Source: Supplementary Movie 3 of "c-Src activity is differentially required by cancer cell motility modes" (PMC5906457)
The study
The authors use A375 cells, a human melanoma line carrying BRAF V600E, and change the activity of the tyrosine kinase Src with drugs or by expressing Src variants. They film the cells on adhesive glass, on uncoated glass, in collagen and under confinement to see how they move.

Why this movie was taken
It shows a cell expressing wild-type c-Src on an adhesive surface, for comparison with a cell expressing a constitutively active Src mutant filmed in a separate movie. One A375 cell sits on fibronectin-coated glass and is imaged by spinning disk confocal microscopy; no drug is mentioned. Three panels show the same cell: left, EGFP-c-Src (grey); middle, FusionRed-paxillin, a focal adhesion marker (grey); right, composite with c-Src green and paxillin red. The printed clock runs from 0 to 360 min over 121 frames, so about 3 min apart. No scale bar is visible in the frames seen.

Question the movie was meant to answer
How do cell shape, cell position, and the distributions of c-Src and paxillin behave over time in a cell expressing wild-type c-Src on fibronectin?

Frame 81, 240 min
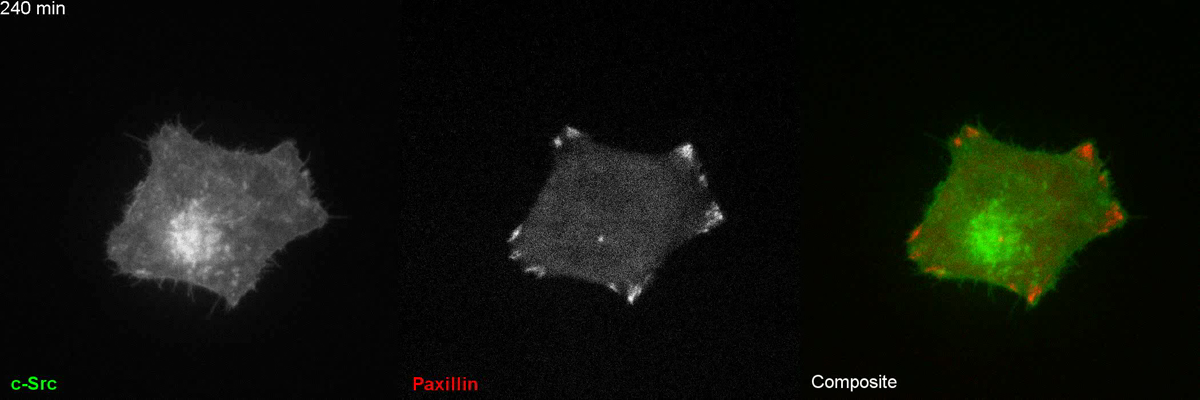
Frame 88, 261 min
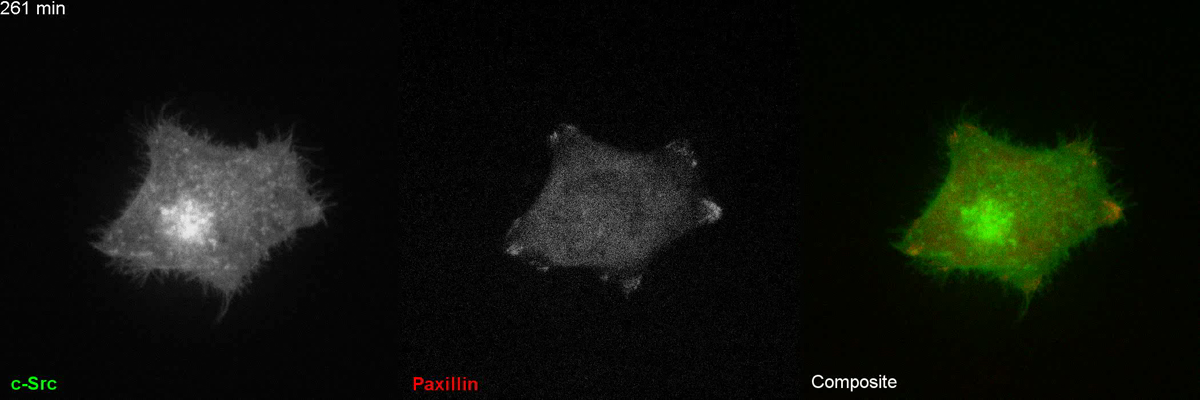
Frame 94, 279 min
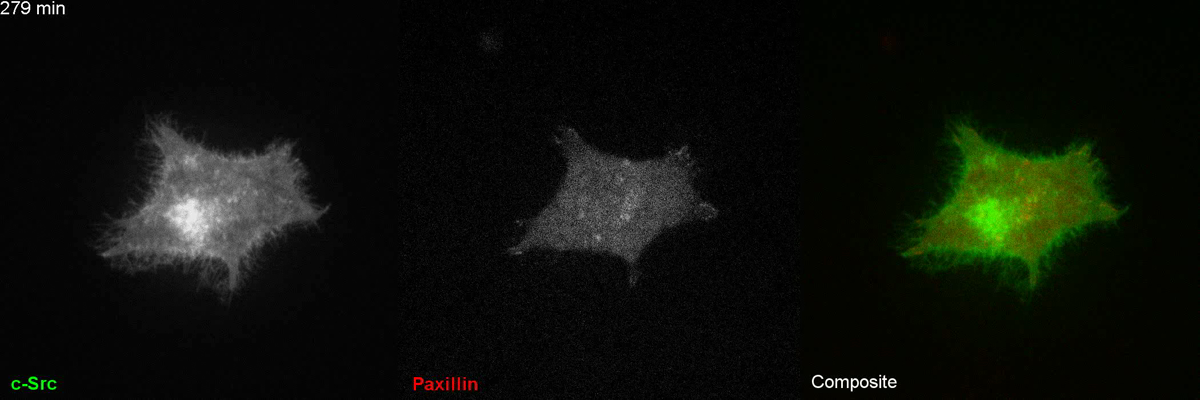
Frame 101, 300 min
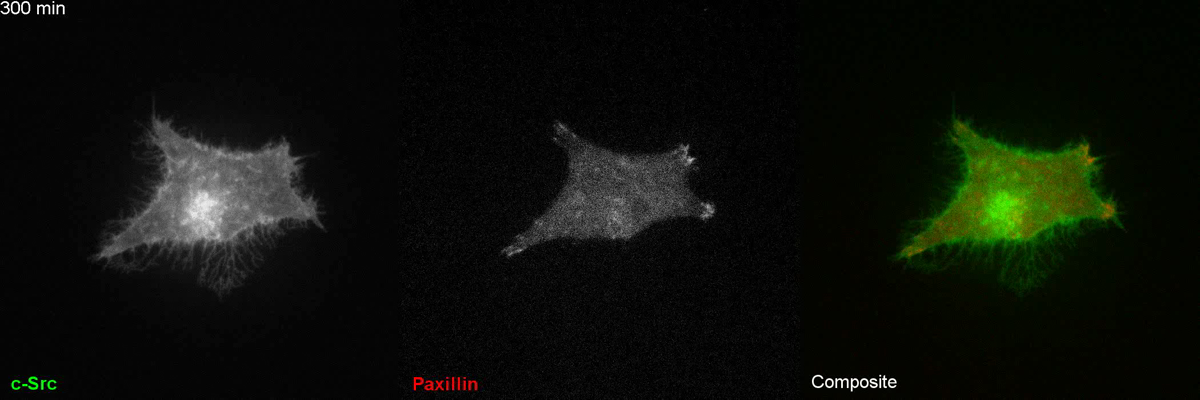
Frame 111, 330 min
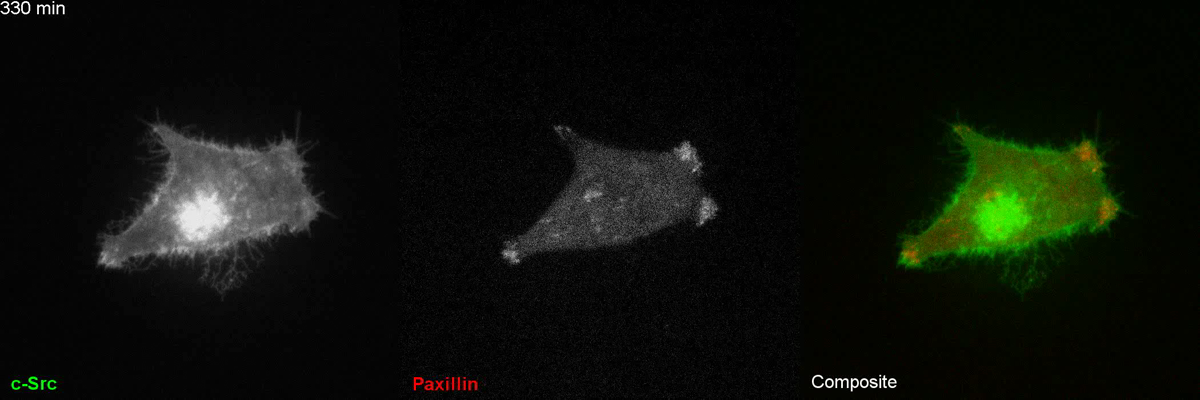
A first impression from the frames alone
Paxillin drops at every corner together, then returns at only some of them. Seen: for four hours adhesions turn over corner by corner. Between about 255 and 279 min every corner dims and the sides pull inward, while body paxillin changes much less. From about 294 min the upper-right, right and lower-left corners brighten, the lower corner is lost, and the upper-left corner stays weak. Established: RhoA/myosin activity, calcium and FAK/Src signalling can change adhesions across a whole cell. Inference: a cell-wide pulse may have tested all the anchors, keeping some and discarding others. A focus change could exaggerate the dimming, but the shape change and the selective recovery are harder to explain that way.

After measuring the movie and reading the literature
Cell drops all its anchors, then regrows three
In one filmed melanoma cell, after about four hours of independent turnover, all five corners lost the adhesion protein paxillin within about ten minutes, the cell shrank by a quarter, and strong adhesions returned at only three corners; the cause is untested.

What cannot be settled comes first: the cause. This is one event in one cell, without a DNA marker, a calcium or RhoA sensor, a z-stack or a light-dose control.

What is seen is solid. For four hours the five corner adhesions of this nearly stationary A375 cell varied independently (r -0.24 to 0.18). Then all five lost half of their drop in paxillin between 255 and 264 min. The joint fall appears at no other time, with four box sizes, and exceeds all 5,000 shuffled controls. Body paxillin rose meanwhile, from about 45 to 70, consistent with release into the cytoplasm, thickening, or both.

Loss led and retraction followed: area was still 95% at 264 min and reached its 75% minimum at about 300 min, leaving a fringe of Src-labelled fibres. From about 294 min the right and upper-right corners, and then the lower-left, recovered to roughly 80-100% of former brightness. The bottom corner was lost and the upper-left ended as a weak tail.

A focal shift alone is unlikely. In the same boxes Src held or rose at three of five corners while paxillin more than halved, paxillin edges stayed sharp and outside fibres sharpened. Against this, Src fell at lower-left and bottom, Src edges blurred, and total in-plane Src dipped about 15%. Focus or cell thickening may therefore exaggerate the depth.

The reader's interpretation is partly supported. 'Cell-wide' is shown; a signalling 'pulse' that 'tested' anchors is not. The lost bottom corner had been among the strongest, so prior strength did not decide survival; remaining contact is a simpler, inferred account.

The nearest known biology is adhesion loss before division. A paxillin-channel spot and faded nuclear shadow hint at it, but the shadow faded too early and is focus-sensitive, one Src cluster persisted, and the cell neither rounded nor divided. Loss of Src signalling fits poorly, since dasatinib loss is staggered and unrecovered. Imaging or other stress leads my list at about 0.4: the event is late and follows a field shift. Yet Movie 4, equally long, shows no such event in its Src channel. Movie 1 shows none either, but lasts only two hours.

The paper shows this cell only to 90 min, in Fig. 1d, and mentions little motility; I found no report of the event. Supplementary Figs 1, 4 and 5 do not show it. It is a real event of a known kind and unknown cause.

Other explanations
1. Cell-cycle adhesion loss (late G2/prophase, perhaps aborted), about 0.25. For: global disassembly with retraction fibres; bright paxillin-channel spot near the Src cluster at frames 79-87 and nuclear shadow weak afterwards. Against: shadow already faded by frame 77 (0.44 to 0.77) and also fluctuated at frames 21-29, so it is focus-sensitive; one Src cluster persisted (peak/median 2.4-2.7); no rounding or division; strong adhesions back in about 45 min. Untested without a DNA marker.
2. Spontaneous contractile, calcium or RhoA pulse (the reader's idea), about 0.25. For: retraction, reversibility. Against: adhesion loss precedes most area loss. No sensor; untested.
3. Loss of Src signalling, about 0.05. Dasatinib loss is staggered and unrecovered; EGFP-Src amount did not fall at first, but its activity was not measured.
4. Focus change alone, about 0.05; it may exaggerate depth. For: Src edge sharpness and total in-plane Src fell. Against: corner Src held at 3 of 5, exterior fibres sharper, lasting shape change.
5. Bleaching or display scaling, <0.02: body signal rose and corners recovered.

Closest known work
Nearest: PMC9106588 (opened, passages): CDK1-cyclin B1 drives kindlin degradation; adhesions disassemble at mitotic entry, margins retract, retraction fibres form, small adhesion puncta remain. Same: global loss, fibres, residual specks. Different: full rounding and mitosis. Left as new: partial retraction without rounding or division, and return at 3 of 5 corners, in one A375 cell.
PMC6122981 (opened, passages): adhesion area falls in G2 in live GFP-paxillin HeLa cells; different: leads into mitosis.
PMC7159923 (opened, passages): calcium influx stimulates adhesion disassembly; different: stimulated, other cell types.
PMC8718804 (opened, passages): blue light alters PC3 motility; keyword passages gave no account of adhesion loss.
PMC7614879 and PMC5007458 (search openings only): Ras severs retraction fibres; reversible G2 arrest. Leads, not tests.

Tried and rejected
First script failed on a missing module; first edge-gradient measure returned NaN and was replaced. Focus-only: rejected as sufficient, with contrary readings reported. Mitosis: nuclear shadow inconclusive, Src cluster against. Pre-event corner strength as predictor of recovery: no. Chance coincidence: rejected by box-size and circular-shift tests. Movie 4 paxillin flag: not reproduced in its Src channel. Movie 2 early flag: attributed to an intensity change around drug addition, not proven.

